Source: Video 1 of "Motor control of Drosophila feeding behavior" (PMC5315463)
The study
The authors map the muscles and motoneurons of the adult Drosophila proboscis (the feeding organ, whose parts include the rostrum, the haustellum and, at the tip, the labella). They switch individual motoneurons on or off to test what each contributes to proboscis movement.

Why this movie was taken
It is part of the basic description of how an unmanipulated fly moves its proboscis when it tastes sugar. One wild-type (w1118) adult, immobilised on a glass coverslip, is filmed from the side in ordinary colour video; there is no fluorescent marker and no genetic manipulation. Sucrose (200 mM in the methods) is applied to the anterior legs; the pale object at lower right at the start is probably the sucrose-soaked tissue, but it is not labelled. The flies in this experiment were mostly starved; the feeding state of this one is not stated. Single panel. The same sequence plays first in real time, then at 0.1x speed, so many frames repeat. Recording was at 25 or 50 frames/s; no clock or scale bar is given.

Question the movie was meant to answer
After sugar touches the legs, which parts of the proboscis move, in what way, and in what temporal relation to each other?

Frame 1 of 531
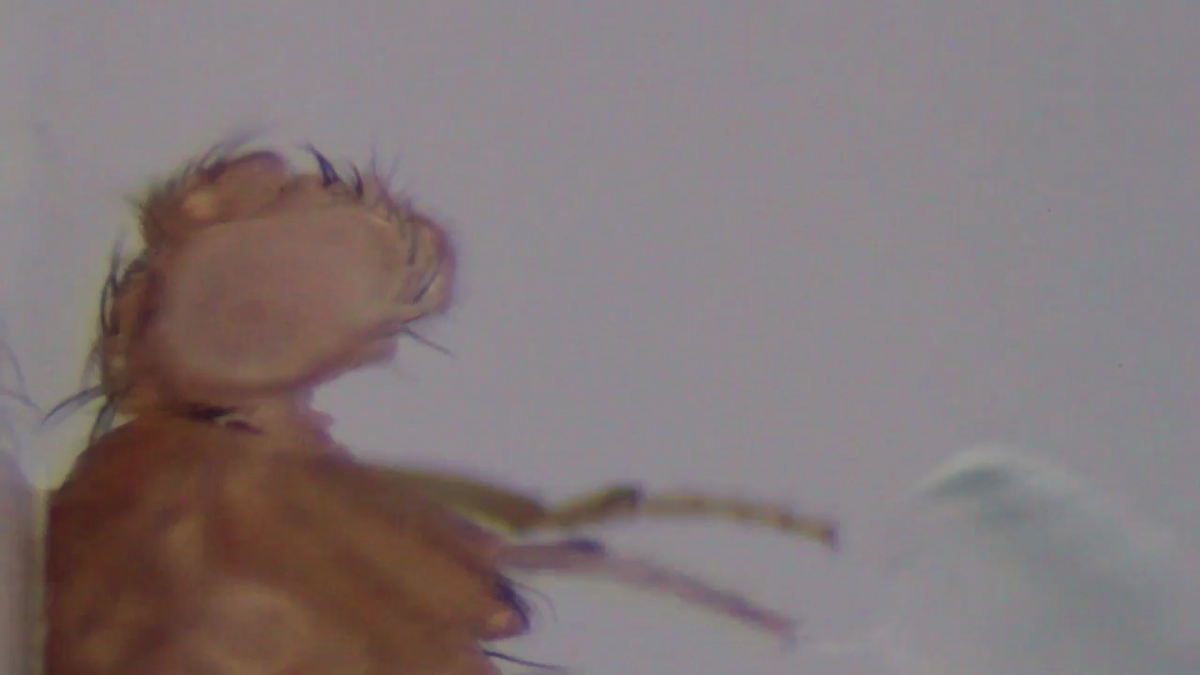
The fly is at rest before tasting, with its proboscis folded beneath the head: only a low bump and a few fine bristles project from the head's underside, between the face and the neck. The pale eye fits w1118, whose defective White transporter keeps pigment out of the eye. Both forelegs reach forward. A clear gap separates the farther foreleg's tarsus from the pale object, probably the sucrose-soaked tissue, but a faint wet margin already lies close beside the nearer tarsus, so the exact moment its taste neurons first meet sugar cannot be read from the frames.

From other work, sweet-sensing neurons in the tarsi form two classes: one ends in the thoracic ganglia and helps suppress locomotion, the other sends its axons directly to the brain and helps start feeding (PMC4762887). In the subesophageal zone, hunger-tuned circuits then recruit proboscis motoneurons (PMC9292995). Their muscles work the organ as a jointed chain: the rostrum swings out from the head, the haustellum unfolds from the rostrum, and the labella at the tip extend and spread to bring their own taste bristles and food channels onto the food. Opposing muscles fold the chain back.

The experiment asks whether these joints move one after another or overlap in time, which would show how the motor commands are coordinated. This frame gives the retracted baseline; muscle and neuron activity can only be inferred from movement.

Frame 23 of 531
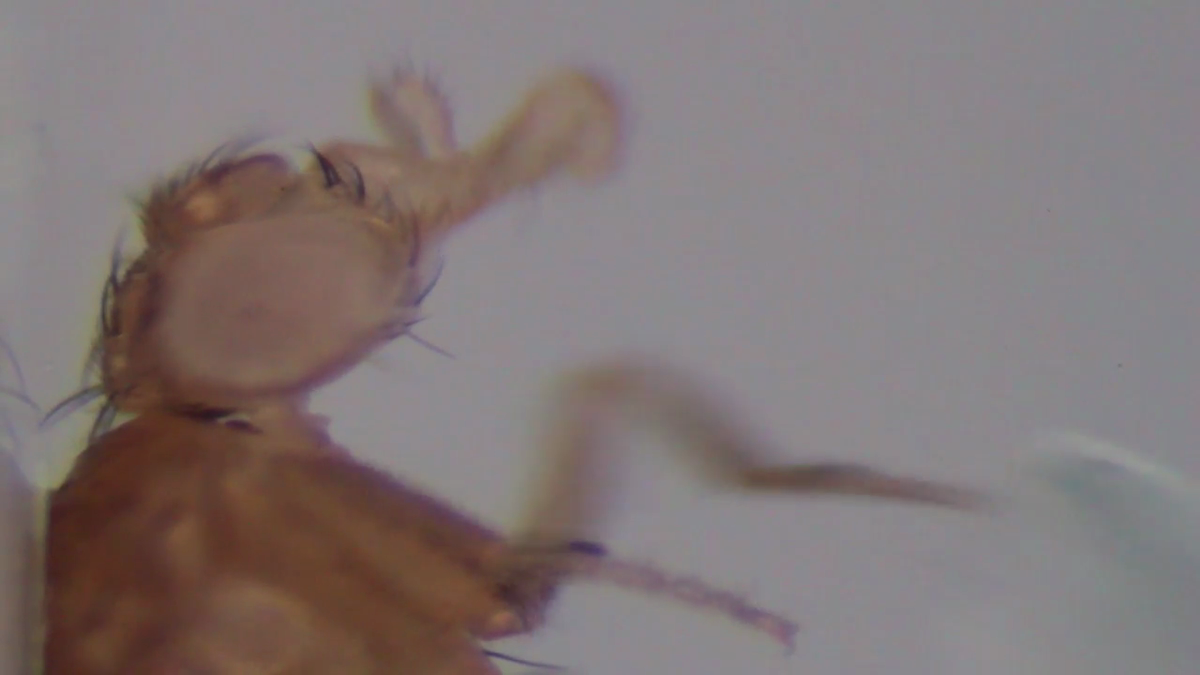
Sugar contact has triggered proboscis extension. The farther foreleg's tarsus meets the pale object at about frame 8, and the folded proboscis keeps its outline through frame 9. Its outer margin begins to bulge at frames 10-11 and advances fast from frames 12-13. The lag after visible contact is therefore only two or three recorded images, or more if the nearer tarsus met the wet margin first; this is the time for the signal to pass from leg taste neurons to the brain and out to the motoneurons. By frame 16 the rostrum has swung out, carrying the bristly maxillary palp with it. The haustellum is already partly free, then opens away from the palp and straightens through frame 23. The rostrum therefore seems to lead, with the haustellum overlapping it rather than waiting for it to finish.

Muscle 9, the rostrum protractor in other work, probably drives the swing, and haustellum extensors such as muscle 4 the unfolding; muscle 9 also affects the haustellum (PMC7316511). The labella form a rounded tip, with no clear spreading visible. The response suggests a permissive feeding state. By frame 23 the foreleg has lifted and bends outward as the object recedes, perhaps reaching after it or pulled along.

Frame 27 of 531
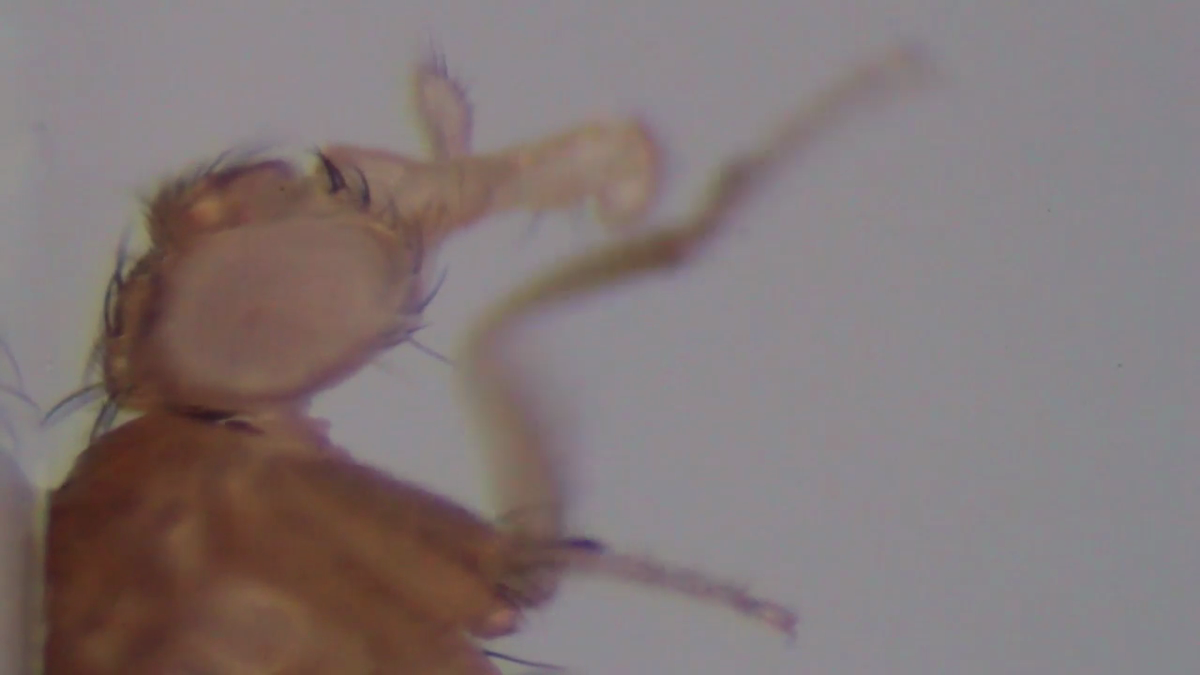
The proboscis stays out and keeps extending after the food has gone, so the motor command outlasts the food's presence, at least briefly. The haustellum swings from slanting toward the face to pointing almost straight out from beneath the head, and its tip moves farther from the head. This is mainly opening of the rostrum-haustellum joint, so haustellum extensors are probably dominant. The rostrum is still protracting slowly, because its face-side edge keeps rising and flattening; the palp tilts with the haustellum but by much less, so it does not report the rostrum's rotation faithfully. The head also begins to nod forward on the neck, by only a degree or two. The labella now form a clearer hooked lobe on the foreleg side, but no spreading is evident; the hook may be a stage of labellar unfolding or a turn toward where food would be.

The foreleg stretches after the retreating object through frame 25, then recoils beside the labella by frame 27; frame 26 blends the two positions. This abrupt release favours the "pulled along" reading: the tarsus was probably stuck to the object and sprang back, although active withdrawal could add to it.

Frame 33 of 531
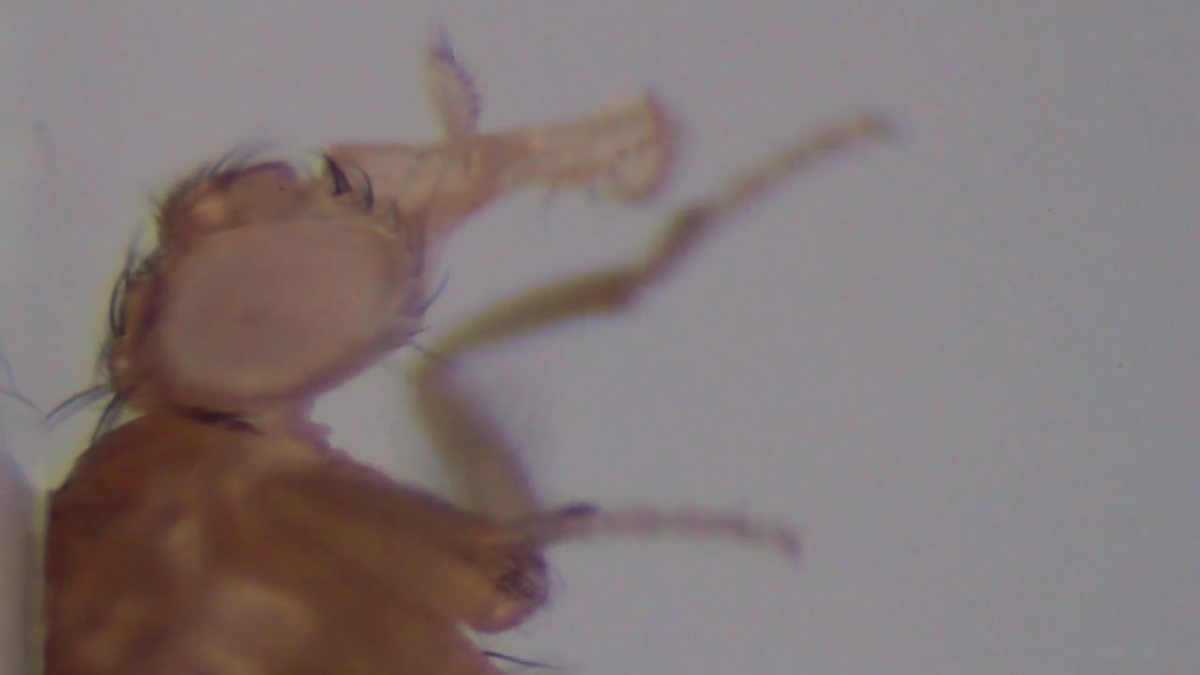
The labella now change posture while the chain nears full extension. At frame 27 the labella form a rounded lobe hooked toward the foreleg. From frame 28 a corner sharpens on the palp side, and through frames 30-33 the tip becomes a blunt end with a broad face pointing outward. The face turns without clearly widening, which fits labellar extension; in other work muscle 6 extends the labella and muscle 7 spreads them (PMC7316511). In a side view, parting of the left and right lobes is largely hidden, so spreading remains a guess. The earlier hook may have been a stage of labellar unfolding rather than aiming at food.

The rostrum is not yet still: its face-side edge keeps rising and flattening, turning by about 10° relative to the head and carrying the haustellum slightly toward the face. Rostrum protractors are therefore probably still shortening a little, without leg contact.

The farther foreleg settles through frame 31, then its tarsus moves quickly and the leg draws back by frame 33, as the nearer foreleg lifts. The pause suggests active leg movement, distinct from the earlier recoil.

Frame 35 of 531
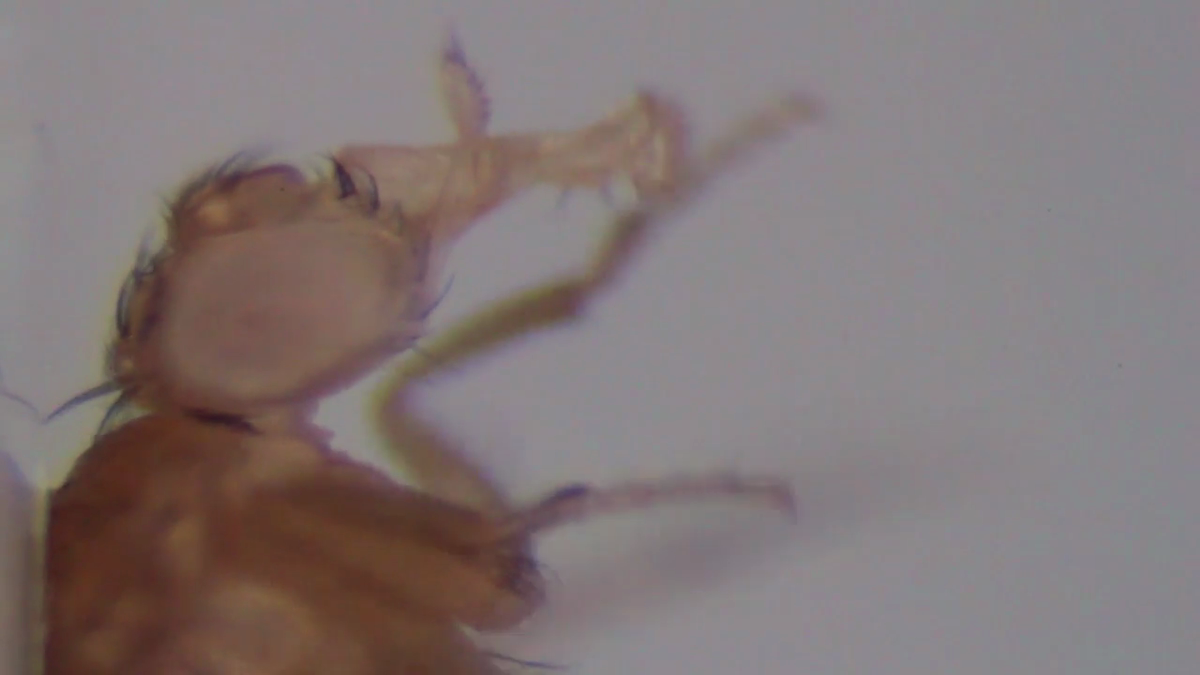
The labella keep opening while the proximal joints hold, which adds support to labellar movement as the last stage of extension. The tip flares more sharply from the haustellum at its palp-side corner, and its outer face looks broader. This fits continued labellar extension and probably spreading, although the foreleg now overlaps the lower lobe and hides part of its outline. The palp and proboscis shift slightly outward, but the head moves by a similar amount, so this needs no further rostrum swing. Rostrum and haustellum muscles probably just sustain their pull.

The foreleg beside the proboscis continues drawing back at a steady pace, its femur rotating toward the body with little bending at the knee. This steadiness favours active withdrawal at proximal leg joints over elastic recoil. Its tarsus crosses the labella in this view, but contact cannot be judged from the side. The other foreleg's tarsus lifts too, so leg movement accompanies the sustained extension; whether it is searching or struggling is unclear.

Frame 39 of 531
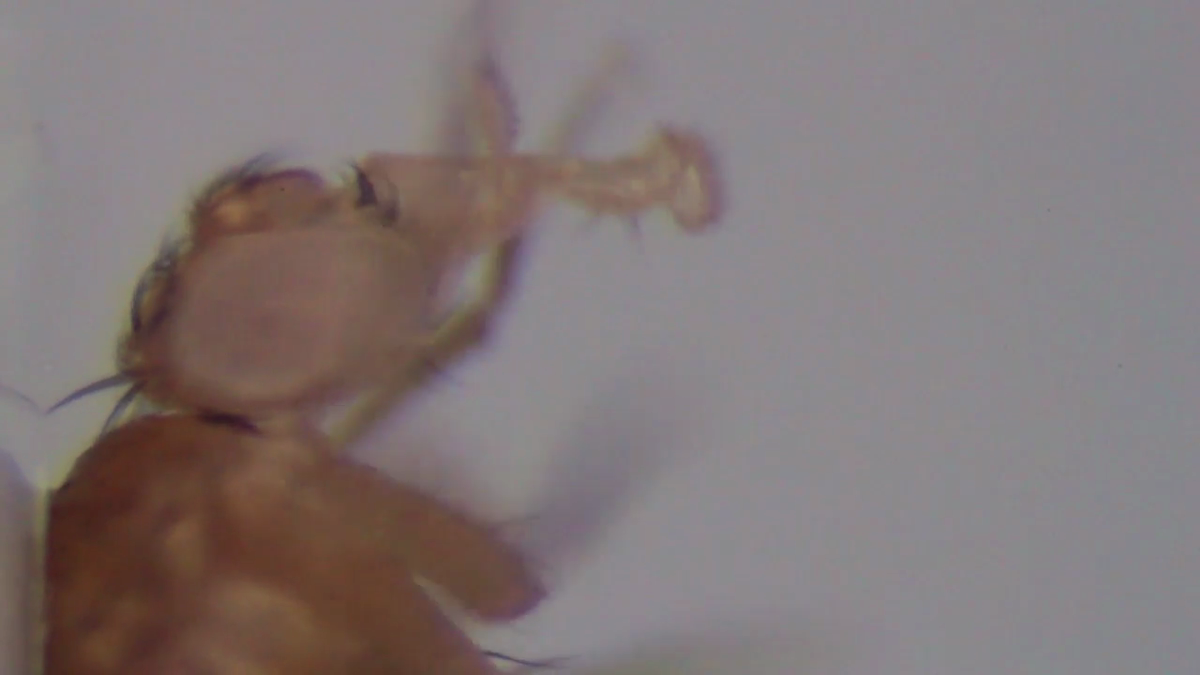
The fly nods its head forward on the neck while holding the proboscis extended, so the head joins the reach as a further moving part. The head turns by about 4° over this interval while the thorax stays still, and this carries the palp, haustellum and labella outward and toward the legs. Relative to the head, the haustellum hardly shifts, so the tilt it shows needs little or no extra work at the rostrum-haustellum joint. In other work the head can reach toward sugar independently of the proboscis joints (PMC7316511); here it could equally be part of a struggle.

The labella keep extending. As the foreleg slides away, by frames 38-39 both corners flare from a narrower haustellum, giving a mushroom-shaped tip. The labellar face keeps its length but turns further toward the palp side, by roughly 20° relative to the head, so labellar extensors are probably still shortening. Spreading of the two lobes remains unproven from the side.

The drawn-back foreleg passes behind the haustellum, so it is the farther one. Other leg segments blur and swing upward as a large proximal segment lifts. This fits vigorous searching or struggling; that such movement leaves the proboscis extended suggests separately controlled motor outputs.

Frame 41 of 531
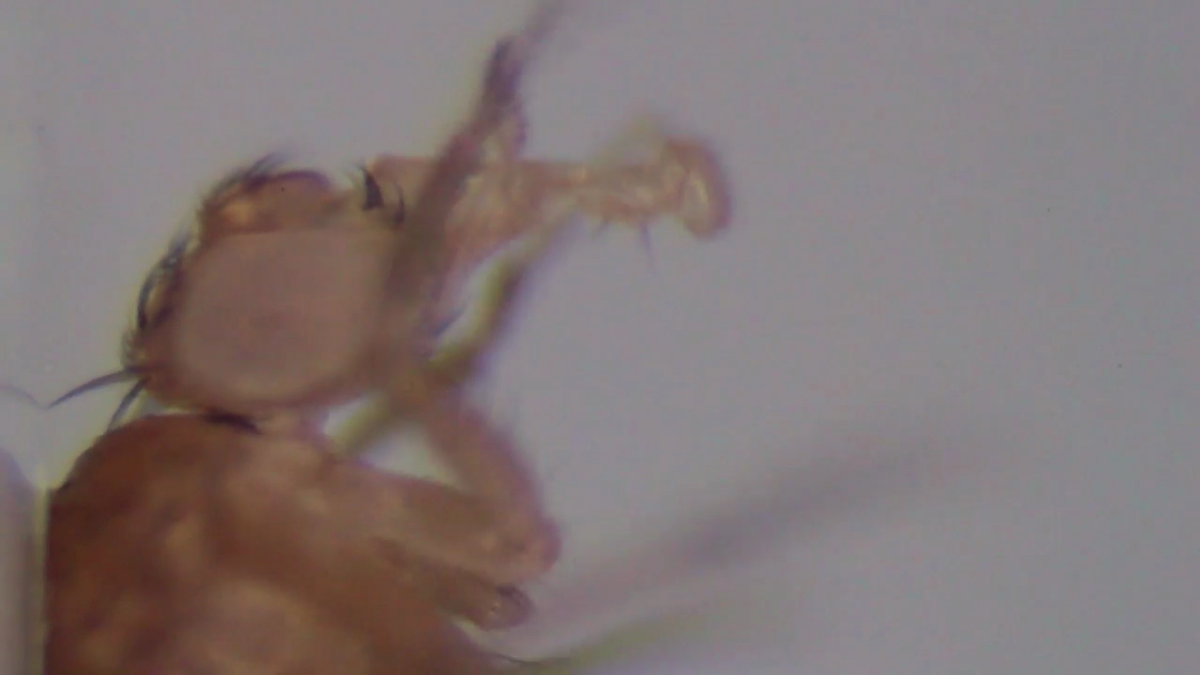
The fly holds its proboscis fully extended while its legs keep moving. The head completes its forward nod, another degree or so, and carries the rostrum and haustellum with it at nearly unchanged angles. The labella turn slightly further toward the palp side by frame 40 and then stop, so labellar extension probably reaches its limit here. Protractors, extensors and labellar muscles probably continue to hold this posture, now well after leg contact ended.

The nearer foreleg comes into clear view sharply folded: its femur doubles back from the large proximal segment toward the head, and its distal segments cross in front of the rostrum. The farther foreleg reverses its withdrawal and tilts back outward, bringing its blurred tarsus behind the labella. Another leg, probably a midleg, swings away from the head fast enough to blur.

These different directions suggest active searching or struggling rather than passive recoil. The forelegs overlap the proboscis without visibly deflecting it, so contact is unproven, and lobe spreading cannot be judged from the side.

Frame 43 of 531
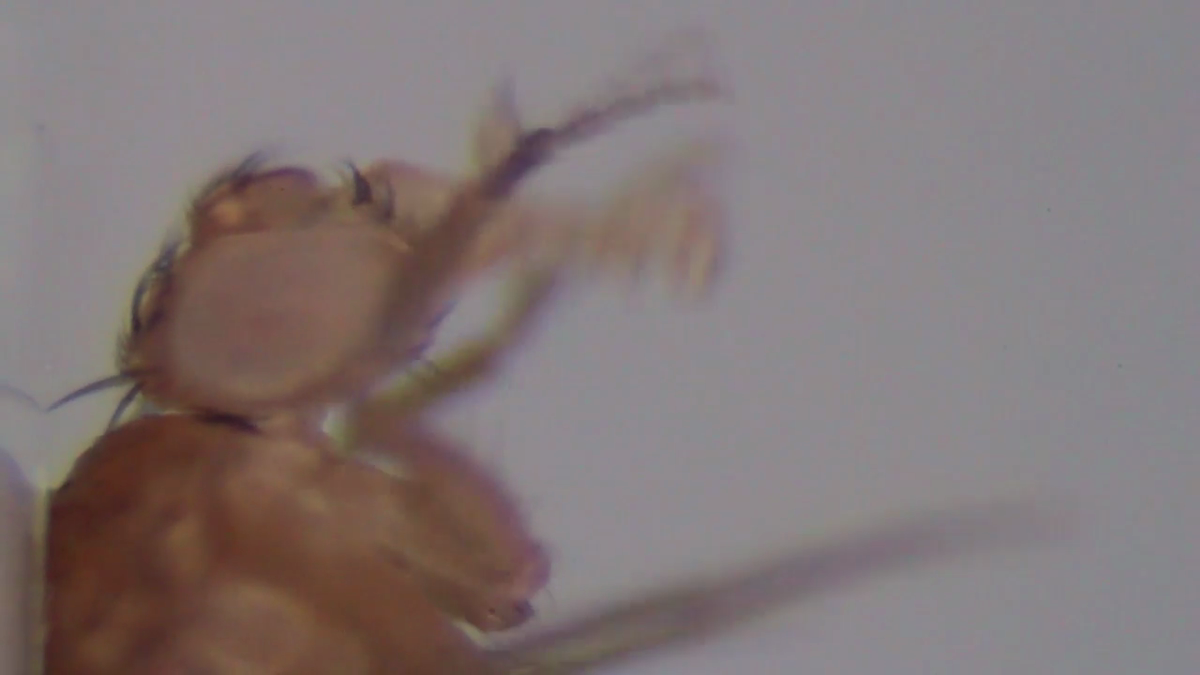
The proboscis leaves its held posture: the haustellum and labella swing quickly toward the legs, slowly at first by frame 42 and then fast enough to blur in frame 43. The tip keeps nearly the same reach, so this is a swing of the extended chain, not folding back. The palp and visible rostrum edge change much less and the head shifts only slightly, which places most of the movement at or near the rostrum-haustellum joint. Haustellum extensors probably open that joint further.

A mechanical cause is also possible. The nearer foreleg, which crosses the rostrum, rotates outward and sweeps its tarsus past the palp side of the labella, while the farther foreleg tilts the same way as the haustellum and overlaps it. Either leg might be pushing or dragging the proboscis, but contact cannot be confirmed in side view. Blur hides whether the labella open or close. The midleg continues its outward swing more slowly, so several limbs still move independently.

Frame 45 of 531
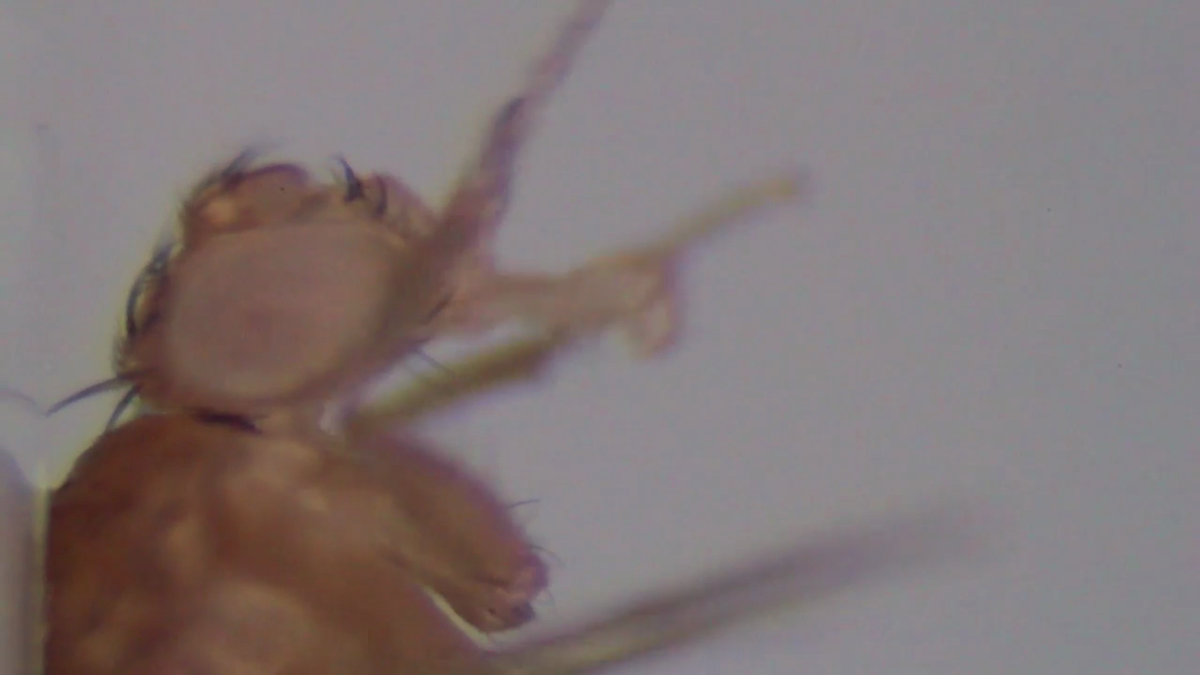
The proboscis keeps swinging toward the legs, and its base now lowers with it. The visible rostrum edge drops back toward the face, so protractors are probably relaxing or rostrum retractors pulling before the haustellum folds. The haustellum stays long and straight, while the labella move inward as well as legward, and slow by frame 45. The head lifts back by under 2°, which would carry the tip away from the legs, so the legward swing belongs to the proboscis itself. The nearer foreleg has moved across the palp and hides it.

This may be the start of retraction, but a searching sweep is as likely. Another sugar-stimulated fly of this study makes a similar legward sweep with a lowered base after the food has gone, then extends again.

The nearer foreleg sweeps away from the labella on the palp side as the swing continues, which argues against it pushing. The farther foreleg's femur rotates in the same direction as the haustellum and its knee opens, so dragging remains possible.

The leg-side labellar lobe reappears as a rounded hook, perhaps the start of labellar folding, though the overlapping leg obscures the opposite corner.

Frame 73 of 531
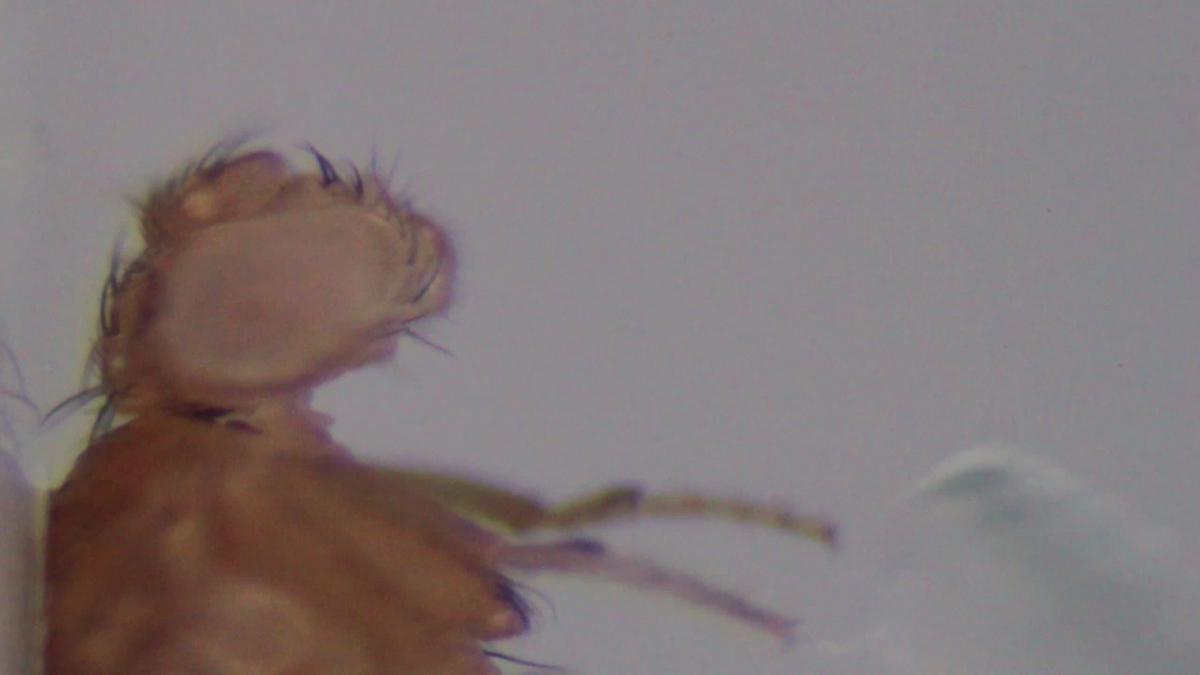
The fly is back in its pre-taste state because the slow-motion replay has begun, not because it has retracted the proboscis. The real-time recording stops at frame 46 with the labella still far from the head, the picture is then blank, and this frame repeats frame 1: the rostrum, haustellum and labella are folded into a low bump beneath the head, and both forelegs reach forward. The farther tarsus is clear of the pale object, while a faint wet margin lies close beside the nearer one.

No folding sequence connects the last real-time posture to this one. Whether the legward swing of frames 43-46 would have become retraction, and in what order the joints fold, is not shown.

The tenfold slower replay shows the same recorded images for longer, so the joint movements are easier to compare. It can test whether the rostrum really leads the haustellum, but it is not a second, independent response and adds no time resolution.

